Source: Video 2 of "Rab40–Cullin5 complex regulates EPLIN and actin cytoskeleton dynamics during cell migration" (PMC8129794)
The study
The authors use MDA-MB-231 human triple-negative breast cancer cells to ask whether Rab40b works with Cullin5 through its SOCS box, and what this does in cell migration, invasion and the actin cytoskeleton.

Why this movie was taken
It is part of the tracking of individual cells moving on a flat surface. The cells stably express FLAG-Rab40b-4A, in which the LPLP motif of the SOCS box is changed to AAAA to disrupt Cullin5 binding; a companion movie shows parental control cells. Cells were plated on collagen-coated glass-bottom dishes, serum starved overnight, then placed in full growth medium and imaged. Yellow is SiR-actin (actin filaments); blue is DAPI (nuclei). FLAG-Rab40b-4A itself is not visible. Single panel, confocal microscope, one image every 10 min for 10 h (60 frames). No clock is printed. Scale bar 20 µm.

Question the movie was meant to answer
How do individual cells expressing this mutant move over time (speed, directionality, persistence), and what do their shape and actin look like as they do so?

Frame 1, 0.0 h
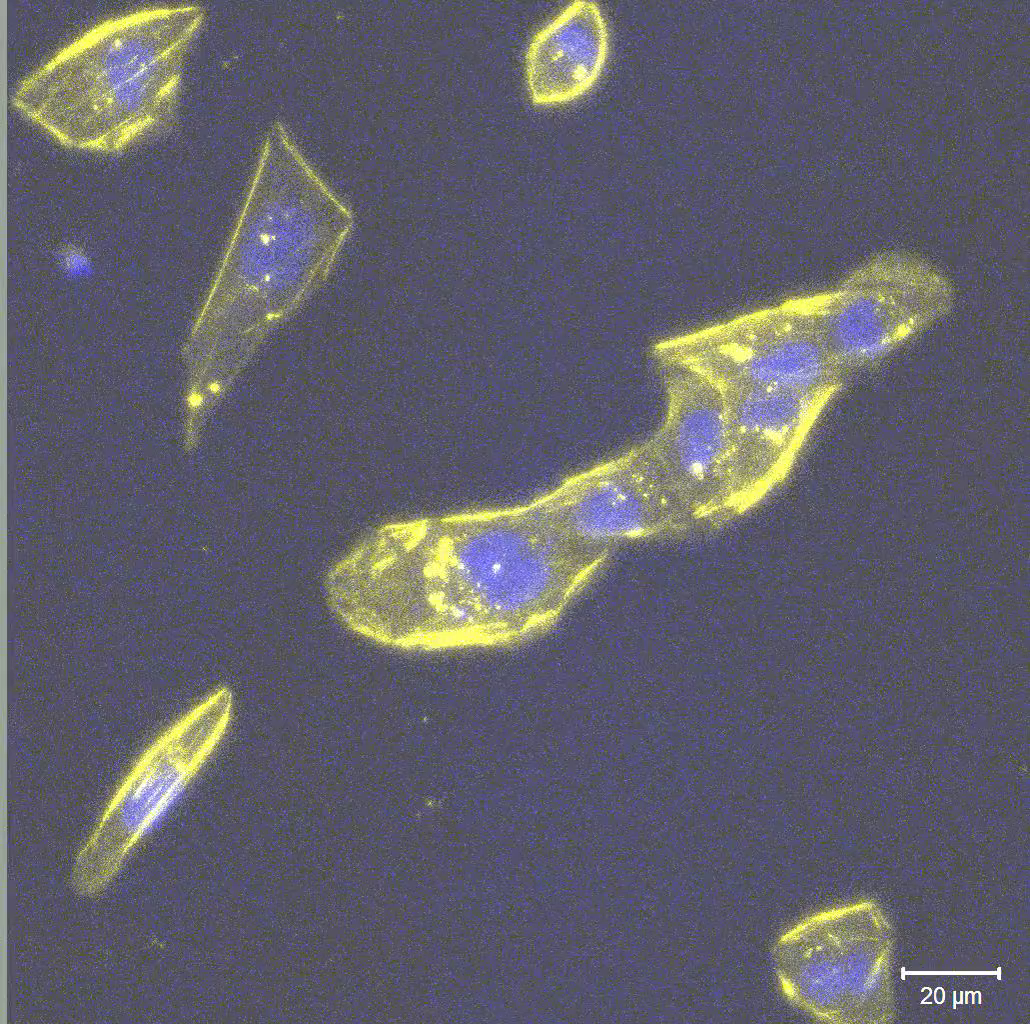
These breast cancer cells crawl by pushing actin polymerization against the front membrane, gripping collagen through integrin adhesions, and pulling the rear forward with actomyosin bundles. Persistent travel requires protrusion to be confined to one end while contractility and adhesion turnover release the other. Rab40b carries a SOCS box that in related proteins recruits Cullin5 to ubiquitylate selected targets. The 4A mutant should lose that partner, probably acting over the cell's own Rab40b, so the movie asks whether this link shapes how actin is organised and how the cells steer.

At the start, just after serum is restored, the cells are attached, spread and under tension. SiR-actin concentrates in thick cables along their edges, several drawn straight or slightly curved between pointed corners, as expected where contractile bundles span adhesions. Some cells already look polarized: the spindle-shaped cell and the far end of the six-nucleus chain each carry a rounded, cable-poor lobe, probably a protrusion, though one frame cannot show its direction. Five other cells stand alone, while the chain's members press closely together. Bright puncta near the nuclei may be actin-coated vesicles or probe trapped in endolysosomes. Whether the heavy cables reflect the mutation needs the parental cells.

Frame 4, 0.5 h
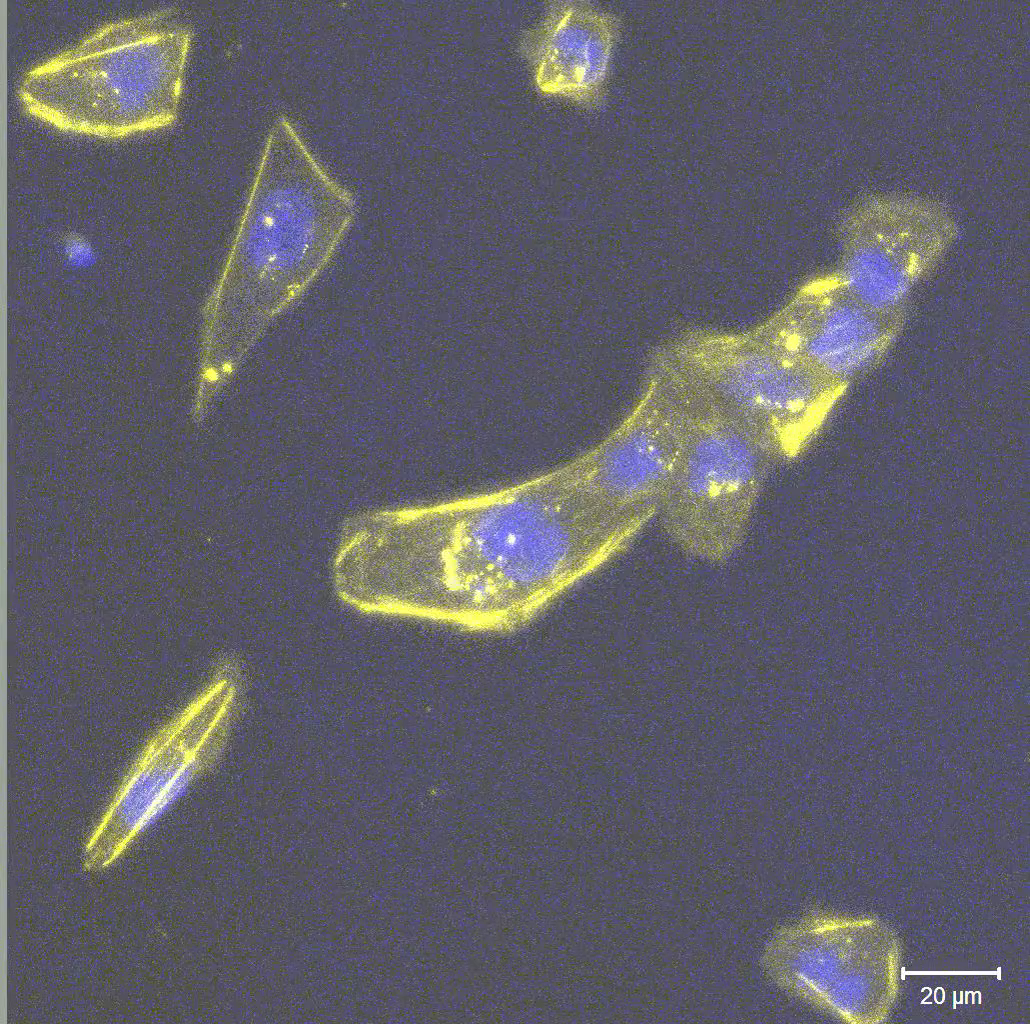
Restored serum now appears to be turning protrusion on in most cells, but not always at one stable front. Growth factors probably drive Rac and Arp2/3 branching, which would build the thin, cable-poor veils spreading past the edge cables in the spindle cell and in the three compact single cells. The spindle cell has switched ends: its original lobe shrank back to a cable-bounded tip and a veil grew at the opposite end, while its nucleus barely moved. So that first lobe did not mark a lasting front.

In the chain, the far-end cell keeps its lobe and carries its nucleus about 8 µm forward. Behind it, a cable-lined corner let go within the first 10 min, suggesting adhesion failure under contractile pull, and a middle cell then pushed a broad lobe out sideways. The kite-shaped cell shortened its tail by about 4 µm without front advance. Half an hour without controls cannot assign the switching to the mutant.

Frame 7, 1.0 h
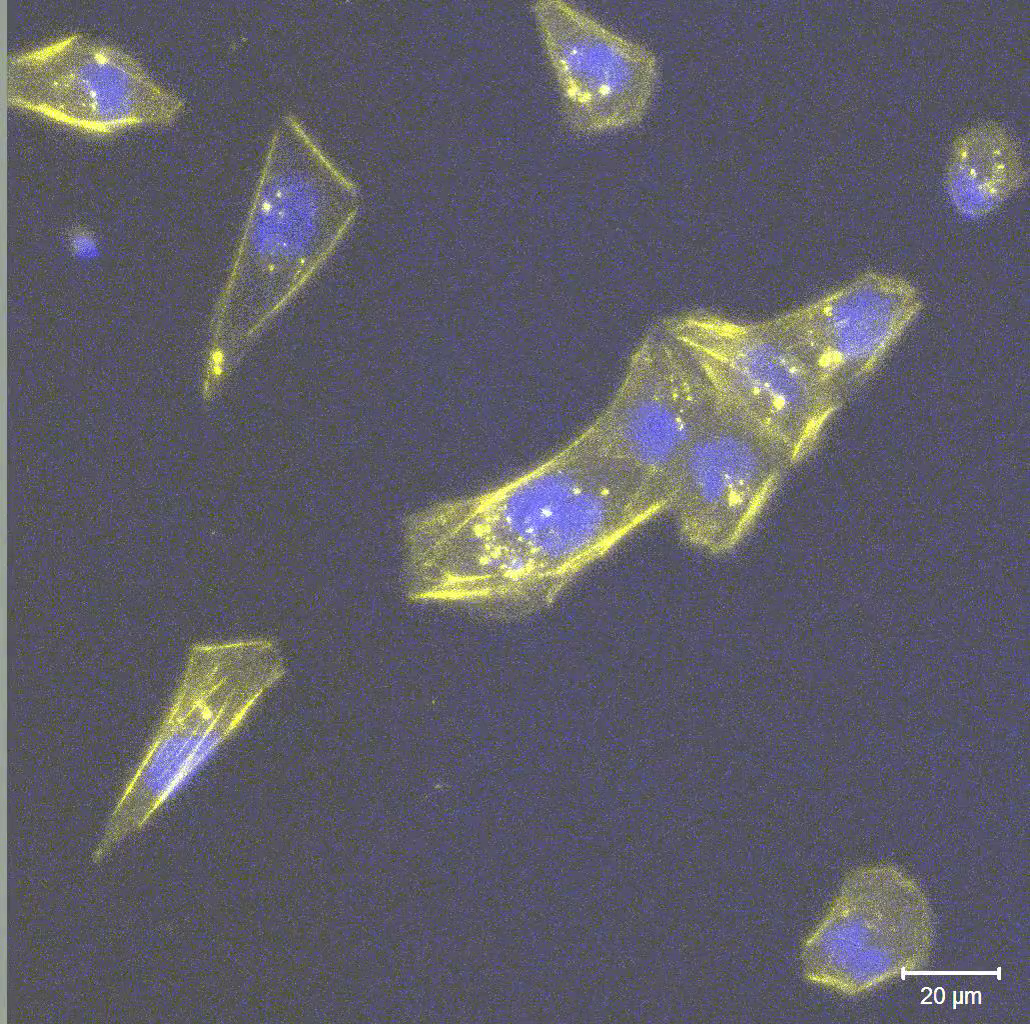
The leading chain cell breaks free by stretching, then releasing its rear. Over 20 min it thins into a narrow, edge-cabled process while still touching its neighbour; within the next 10 min it is separate and compact, its nucleus nearly 20 µm farther on and a rounded lobe ahead. Forward traction and contractility probably overcame the cell-cell contact and rear adhesions. At the chain's opposite end, the large cell retracts about 14 µm, mostly in one 10-min step, consistent with sudden adhesion release.

The spindle cell's new veil proved productive: it fans out, the tail tapers, and the nucleus follows by about 8 µm. The fan now ends in a transverse cable, suggesting contractile actin is replacing the thin veil. The lowest single cell swaps its lobe for one on another side, with its nucleus moving that way, whereas the kite cell mainly shortens its tail. Inside the chain, the sideways lobe stalls and gains an edge cable.

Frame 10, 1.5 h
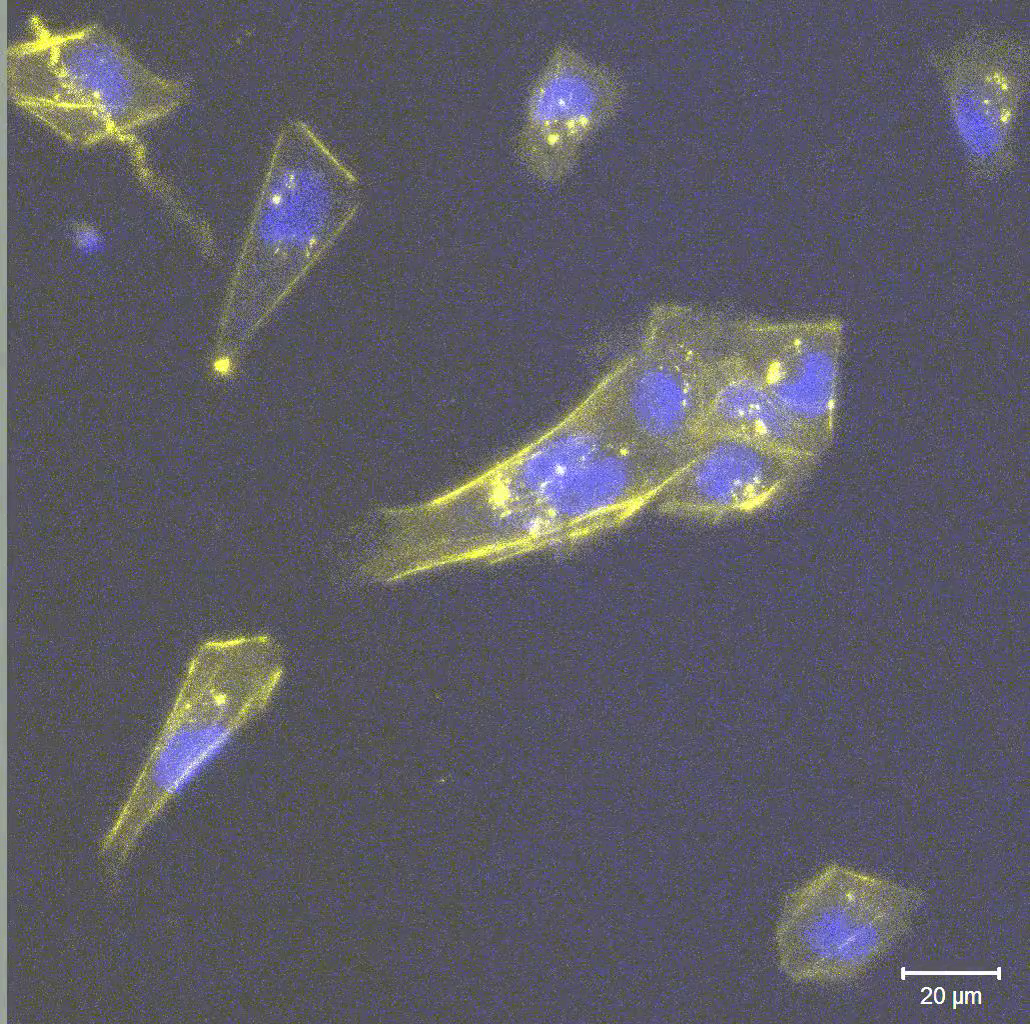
The remaining group now compacts at one end and reaches outward at the other. The cell exposed when the leader left does not follow it: over 30 min it draws back steadily, carrying its nucleus about 18 µm toward its neighbours. In the last 10 min the thick cables over the adjacent cell disappear while thin sheets spread along the group's edge, suggesting tension was released and branched actin took over. The large cell opposite extends a veil about 10 µm outward between long edge cables, but its nuclei lag, so this is stretching rather than travel.

The freed leader, in contrast, keeps its heading (nucleus about 13 µm onward) and fans out. The upper single cell narrows, releases its long rear and becomes compact and cable-poor. The lowest cell again shifts its lobe. The spindle cell stalls behind its transverse cable, and a faint veil appears at its tail. The kite cell only shortens its tail.

The beaded strand across the upper-left cell appears within 10 min and is probably drifting debris, not a protrusion.

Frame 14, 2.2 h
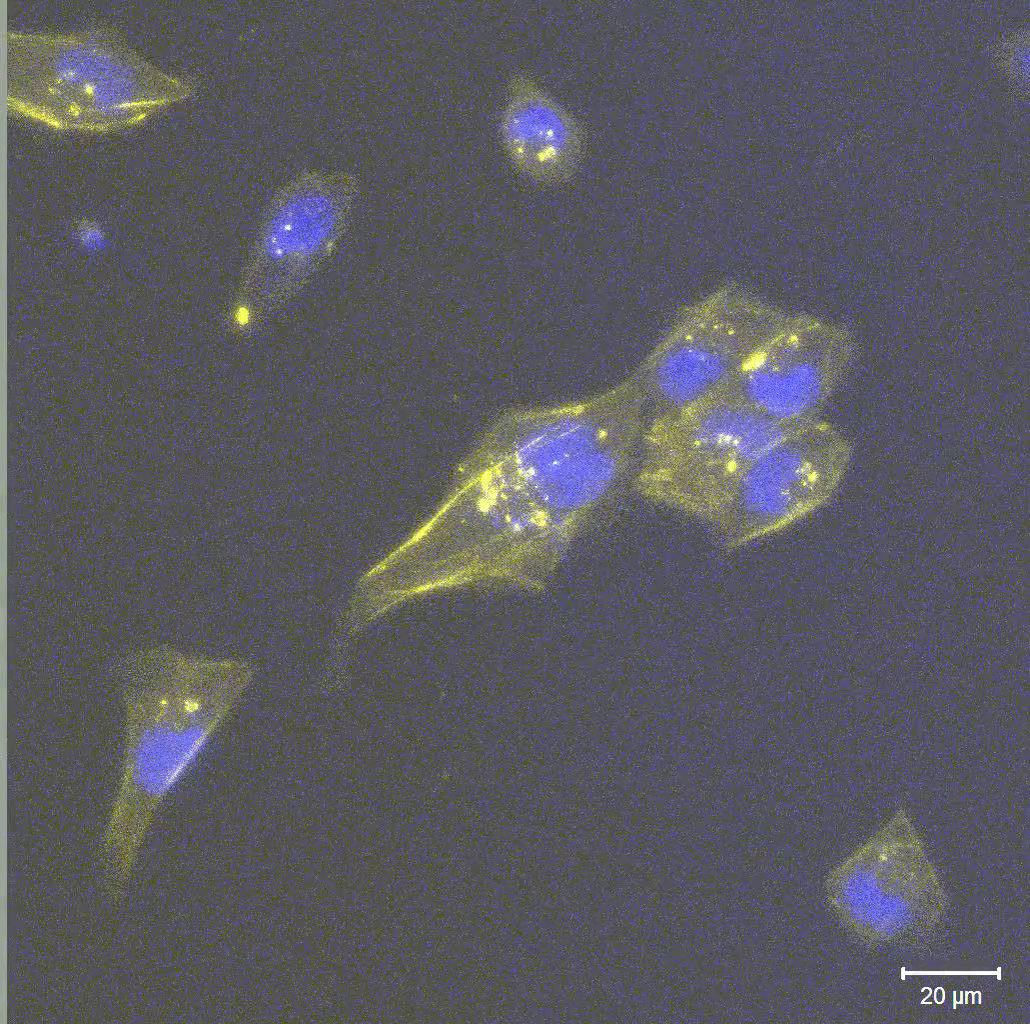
Tension across the group is being redistributed, and the large cell is peeling off without travelling. Its lower cable loses its hold beside the cluster and a veil spreads from that flank. The long upper cable it shared with a neighbour then weakens, leaving a narrow bridge above an open gap. Its front thins into a fine tip, yet its nuclei hardly move. Two cluster nuclei shift about 9 µm, away from it, while the central cell spreads into the gap, probably by branched-actin growth.

Several cells lose edge cables, probably as contractile bundles disassemble when adhesions release. The kite cell loses its cables in one 10-min step as both ends shorten, then grows a veil; the spindle cell replaces its transverse cable with a broad veil. Motion comes in bursts: the lowest cell advances about 9 µm, then stalls, and the upper single cell reverses. The leader keeps going and nearly leaves the field. The beaded strand vanished within 10 min, supporting debris.

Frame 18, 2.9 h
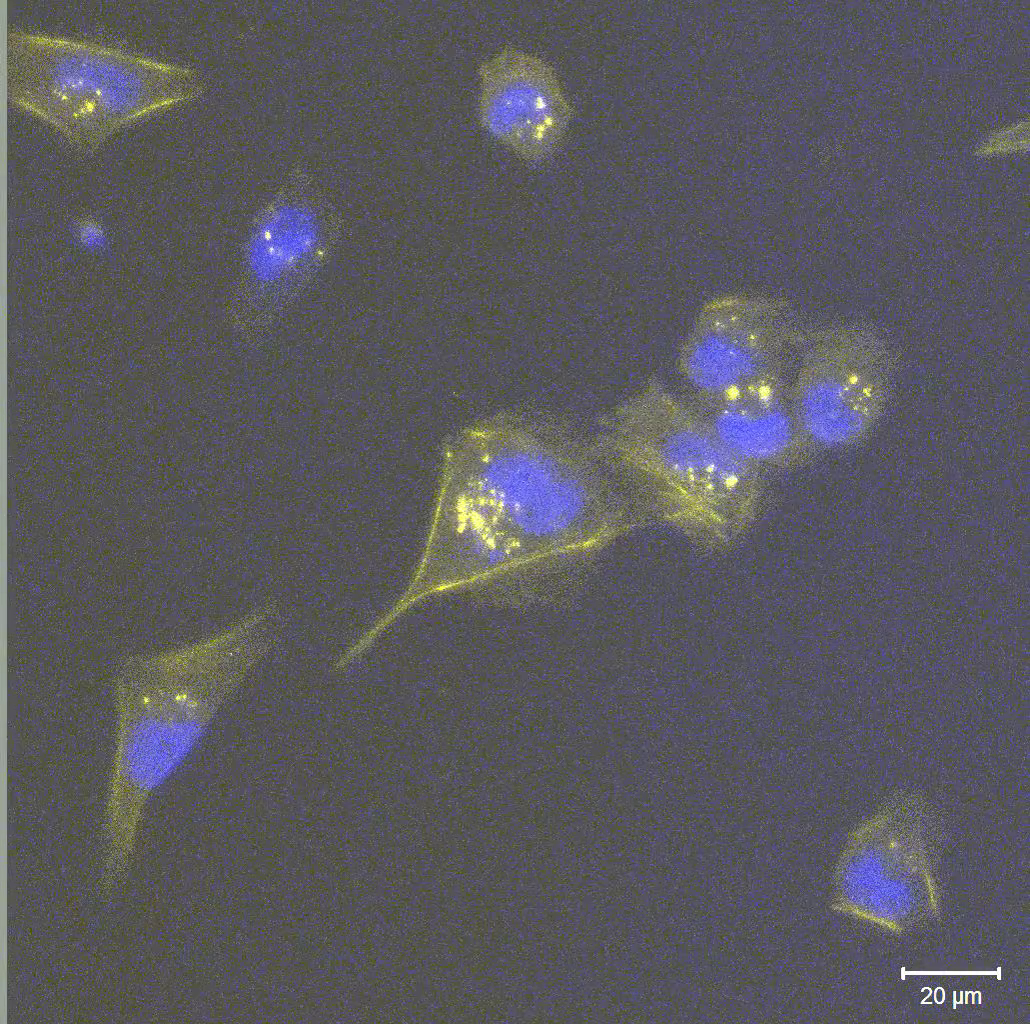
The large cell now breaks its bridge to the cluster, but separation does not last. Its upper link holds while tension cables run along it, then snaps between 2.5 and 2.7 h. Its nuclei end about 9 µm farther from the group, probably drawn by contractility against the distal anchor. That distal end collapses into a thin cable-lined stalk with a nearly fixed tip, so it now looks like a retained anchor rather than an advancing front. By 2.9 h veils from both sides meet again.

The cluster loosens and rearranges. One outer cell loses its edge cable and swings around its neighbour, its nucleus moving about 18 µm, mostly after 2.5 h, while its neighbour's nucleus shifts inward. The cell facing the gap builds parallel bundles, probably gripping collagen.

The spindle cell extends a pointed process about 13 µm with little nuclear movement. The kite cell rounds, then re-spreads at both ends, its nucleus slipping toward its former tail: protrusion without sustained travel.

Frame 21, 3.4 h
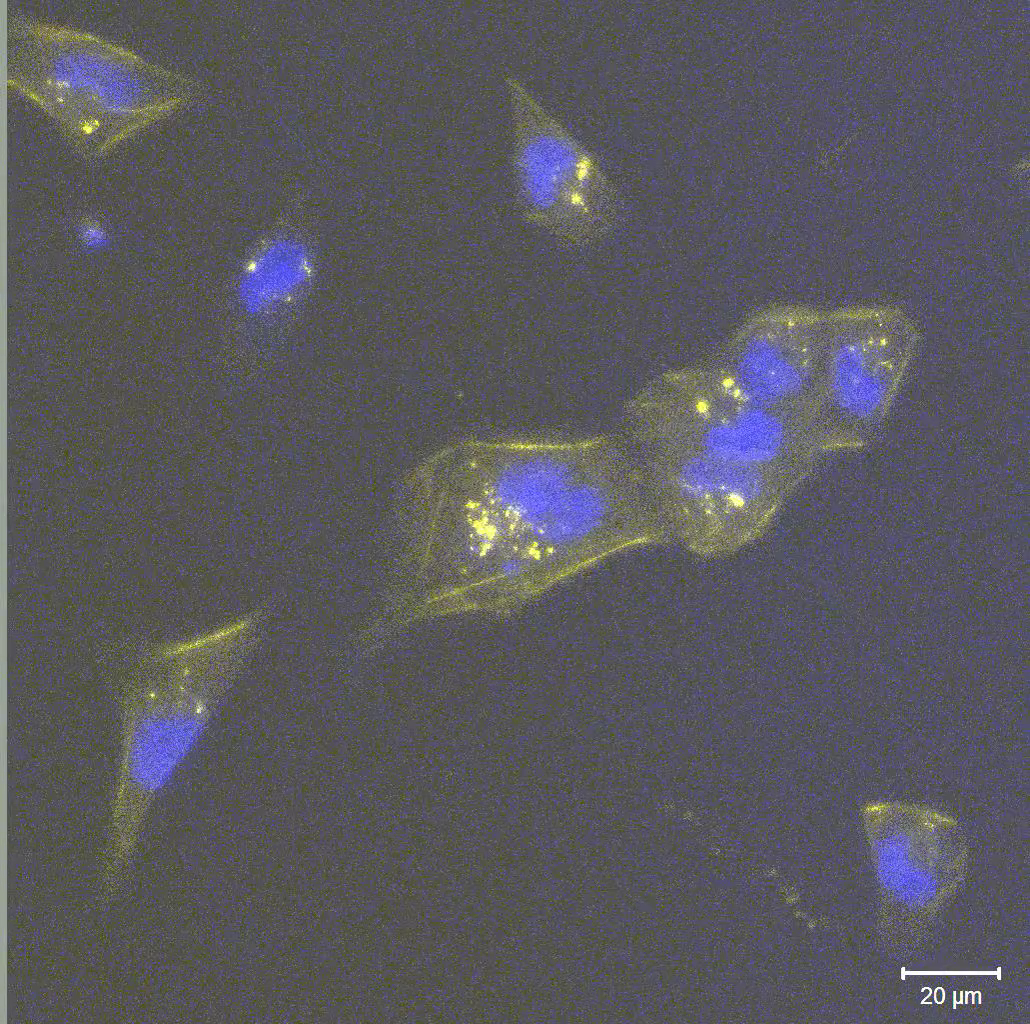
The large cell relaxes its anchored stalk instead of being dragged by it. Between 3.1 and 3.2 h the side cable and stalk lose strong SiR-actin signal; a thin veil then spreads outward past the old cable, probably as local contractility falls and branched actin takes over. A straight cable forms along its cluster-adjacent flank, but its nuclei shift only about 4 µm toward the group. Tension is being relocated, not used for travel.

In the cluster, the two outer cells stretch away from the gap. Their nuclei move about 8-10 µm, and a nearly continuous cable develops along their shared outer edge, while the gap-facing bundles disassemble by 3.4 h.

The upper single cell polarizes, with lobe ahead, tapered tail behind and nucleus about 14 µm onward. The lowest cell flips again: cables replace its lobe and a veil opens opposite. The kite cell's nucleus slips another 7 µm toward its former tail, so its earlier shift now looks like a slow reversal. The spindle cell mainly strengthens one edge cable.

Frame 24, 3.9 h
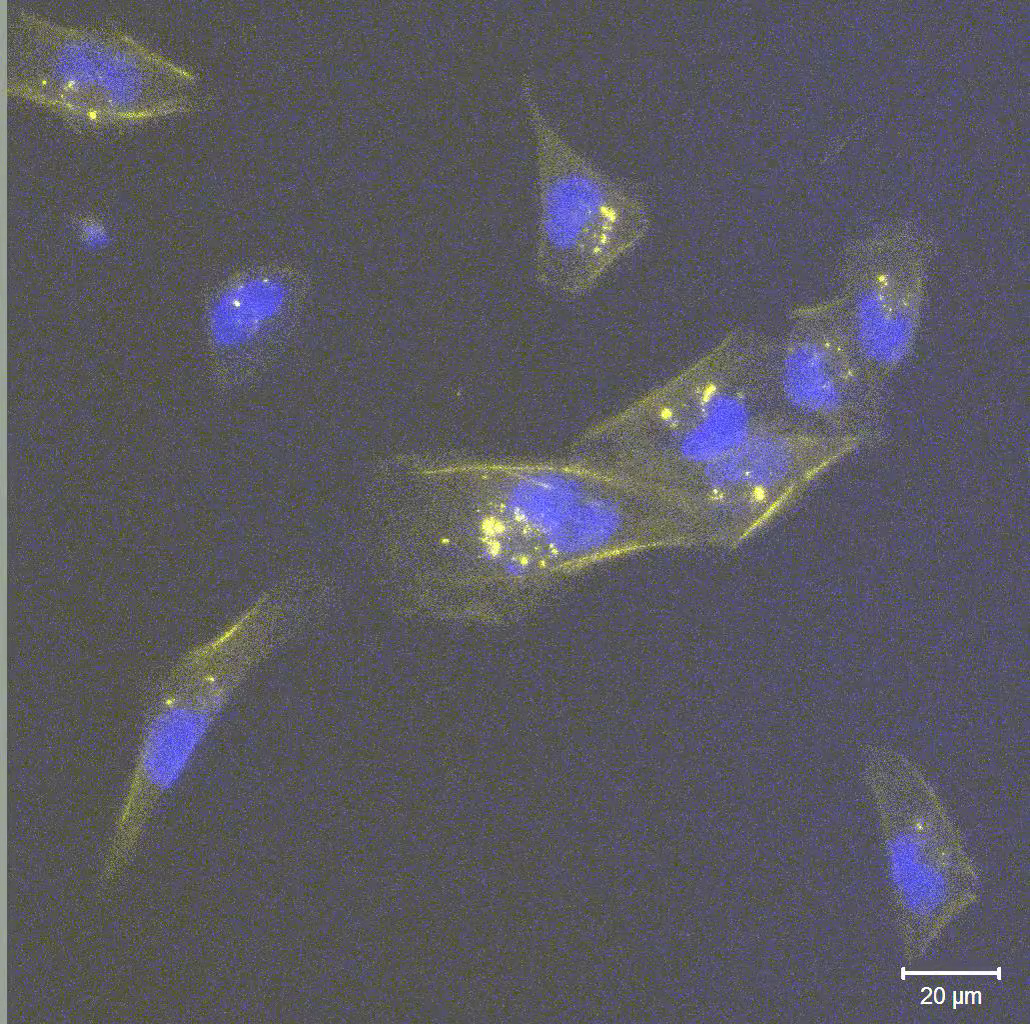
The large cell finally gives up its distal anchor and rejoins the cluster. The relaxation seen at 3.4 h did not last: cables lined that corner again at 3.6 h before it let go by 3.7 h. A broad thin veil, probably branched actin, then fills the freed end, while long flank cables align with the chain and its contact with the cluster closes. Its nuclei shift only about 3-4 µm, so re-spreading is not yet travel.

At the cluster's far end, the shared edge cable disappears by 3.6 h as the outermost cell pulls away. Its nucleus jumps about 8 µm in the next 10 min, then pauses as a veil spreads ahead; its neighbour follows about 9 µm.

The lowest cell flips yet again, protruding where its cables had been while its nucleus hardly moves. The spindle cell withdraws its side corner and extends a thin process. The upper single cell advances about 10 µm, then stalls as its front gains an edge cable, plausibly because contractile bundling replaces protrusion. The cable-poor kite cell moves about 9 µm.

